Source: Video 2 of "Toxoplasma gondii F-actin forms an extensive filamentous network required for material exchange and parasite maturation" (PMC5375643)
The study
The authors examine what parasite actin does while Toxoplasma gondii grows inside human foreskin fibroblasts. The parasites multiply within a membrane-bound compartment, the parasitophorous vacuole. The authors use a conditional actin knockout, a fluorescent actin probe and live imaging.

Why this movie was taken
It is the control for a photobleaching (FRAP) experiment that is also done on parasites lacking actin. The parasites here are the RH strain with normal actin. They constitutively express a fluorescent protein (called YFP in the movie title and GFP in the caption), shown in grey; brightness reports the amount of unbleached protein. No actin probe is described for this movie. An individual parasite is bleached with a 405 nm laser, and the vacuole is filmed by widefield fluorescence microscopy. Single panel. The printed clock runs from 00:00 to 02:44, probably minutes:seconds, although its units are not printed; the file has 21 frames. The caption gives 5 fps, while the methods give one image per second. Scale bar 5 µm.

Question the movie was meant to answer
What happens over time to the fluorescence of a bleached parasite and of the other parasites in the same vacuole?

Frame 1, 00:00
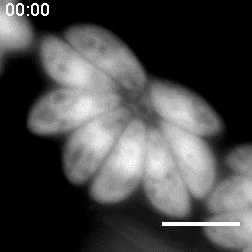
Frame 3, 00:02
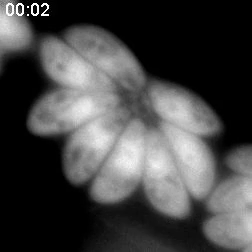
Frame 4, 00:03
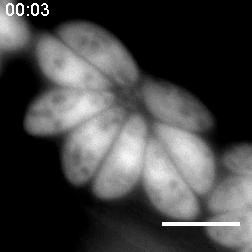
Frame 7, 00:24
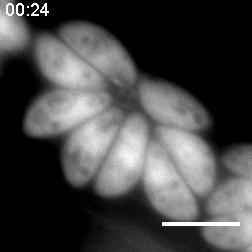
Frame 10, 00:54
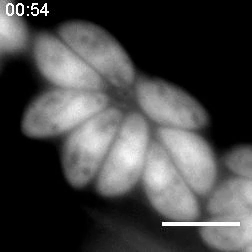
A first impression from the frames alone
Recovery has two speeds: a jump within about one second, then a rise over tens of seconds. The target loses about 30% of its reporter at 00:03, regains a quarter to two-fifths of that loss by 00:04, then needs until about 00:54 to reach two-thirds to three-quarters. Free protein diffusing through one narrow neck into a well-mixed cell should give roughly one exponential. The first jump could be reversible recovery of the fluorophore, refocusing (the apical organelles sharpen in the same step), or a small nearby store such as the residual body or one closely joined sibling, with the rest of the rosette supplying the slower part. The last option would mean the shared cytoplasm is divided into compartments rather than forming one pool.

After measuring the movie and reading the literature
"One-second" recovery jump is probably a clock-label error
In the one bleached parasite of this movie, the sudden "one-second" regain of brightness is most likely caused by a wrong time stamp: the paper's own figure puts that frame ten seconds after the previous one, and recovery is then well described by one smooth curve.

One Toxoplasma parasite in a rosette is bleached and regains fluorescence, which the authors attribute to protein exchanged with connected siblings. The first reader saw a sudden gain between the frames stamped 00:03 and 00:04, then a slower rise, and suggested two supply routes. Everything here rests on one bleached cell in one movie.

Two decisive tests could not be run: reading the acquisition metadata, and a whole-vacuole bleach at the same dose. The conclusion is therefore an inference.

The gain is real. The tracked mean goes from 156 before the bleach to 110 in frame 4, 122 in frame 5 and a plateau near 140; about a quarter of the loss returns in that step and 60-65% in the end. Six of six neighbours changed by at most 1.5%, so global gain or focus is not the cause; a focus change in the target alone is not excluded.

The duration is not supported. With the interval left free, a single exponential asked for more than 5 s in 32 of 32 variants of the measurement, median 9.4 s, while simulated one-second data returned at most about 3 s. With 10 s, one exponential beat two components on the printed clock in 28 of 32 variants. The variants share one cell, and the method read a step stamped 10 s as 6.5-10.4 s.

Figure 2A labels the same vacuole 0, 2, 3, 13, 63 and 173 s and plots points at 3, 13 and 23 s, none at 4 s. By eye, three of three late panels match frames 5, 10 and 21, which the movie stamps 4, 54 and 164 s. From frame 5 onward the movie clock runs 9 s early relative to the figure. The figure's curve has no fast phase.

Some evidence does not fit neatly. Methods (one image per second) and captions (5 fps) agree with neither clock. The published curve, read by eye, is slower than mine: about 35 s against 17-23 s. Cells rearranged more in the 4-5 step than in any later one, so settling may add to the gain.

Reversible GFP recovery is a known cause of false fast phases. The one actin-knockout movie shows no jump, but it differs in reporter, dose and background, and its ratio creeps up later.

Earlier papers report recovery over about a minute and none after whole-vacuole bleaching, and shared supply by all siblings in most wild-type-like vacuoles, but mainly one in CAP mutants. No new biology remains; kinetics should not be taken from Video 2's printed clock.

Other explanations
1. Reversible recovery of the fluorophore. For: GFP photoswitching on a seconds scale is known (PMC4169462). Against: no jump in 1 of 1 knockout movie, but reporter, dose and background differ, and that ratio later creeps from 0.40 to 0.48-0.53, which I cannot separate from focus and background. About 0.02 as main cause; a small part hidden inside 10 s is possible.
2. Refocusing or settling after the bleach. For: all cells moved at the bleach (target about 11 px), structure changes most at 4->5, an apical dark spot is clearer in frame 5. Against: 6 of 6 neighbours stay within 1.5%, and the gain covers much of the target. A target-only focus change was not excluded. About 0.02 as main cause.
3. Small nearby store or one closely joined sibling, i.e. compartments. For: two-component fit on the printed clock, slightly better in 4 of 32 variants. Against: needs the printed clock, which Figure 2A contradicts. About 0.01.
4. Printed clock right and figure wrong. Would need three matching panel labels and the interval fits to be coincidence. About 0.03, in which case 1-3 would reopen.

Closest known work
Nearest result is the source's own Figure 2A, PMC5375643 (opened): the same recovery with 3->13 s spacing.
PMC5477499 (opened at FRAP passages): same assay; recovery in about 1 min with loss in neighbours; no recovery within 3 min after whole-vacuole bleach; rate depends on the number of connected parasites. The early seconds are not described in the passages read.
PMC6372287 (opened at FRAP passages): plateau after about 1 min, images every 5 s, no recovery after whole-vacuole bleach.
PMC6785269 (opened at FRAP passages): images every 1 s; in most wild-type-like vacuoles all parasites appear to contribute; CAP mutants recover mainly from one neighbour.
PMC4169462 (opened at passages): GFP photoswitching creates a false fast FRAP component; mammalian nuclei, not Toxoplasma.
Left as new: no biology; only the note that the movie clock and Figure 2A disagree by 9 s.

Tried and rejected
Dense flow across the bleach failed in the target and underestimated recovery after it; rigid tracking used instead, outlines checked by eye. Scale bar as brightness standard: unusable, shifts in frame 3 and drifts. Structural decorrelation as a timer: right direction in 5 of 5 controls, but 1 s and 10 s steps overlap. Free interval on the known 5->6 step as accuracy control: 6.5-10.4 s instead of 10. Whole-field flash after the bleach in Video 1 (background 31 to 98): if present here it would make the target fall, not rise.

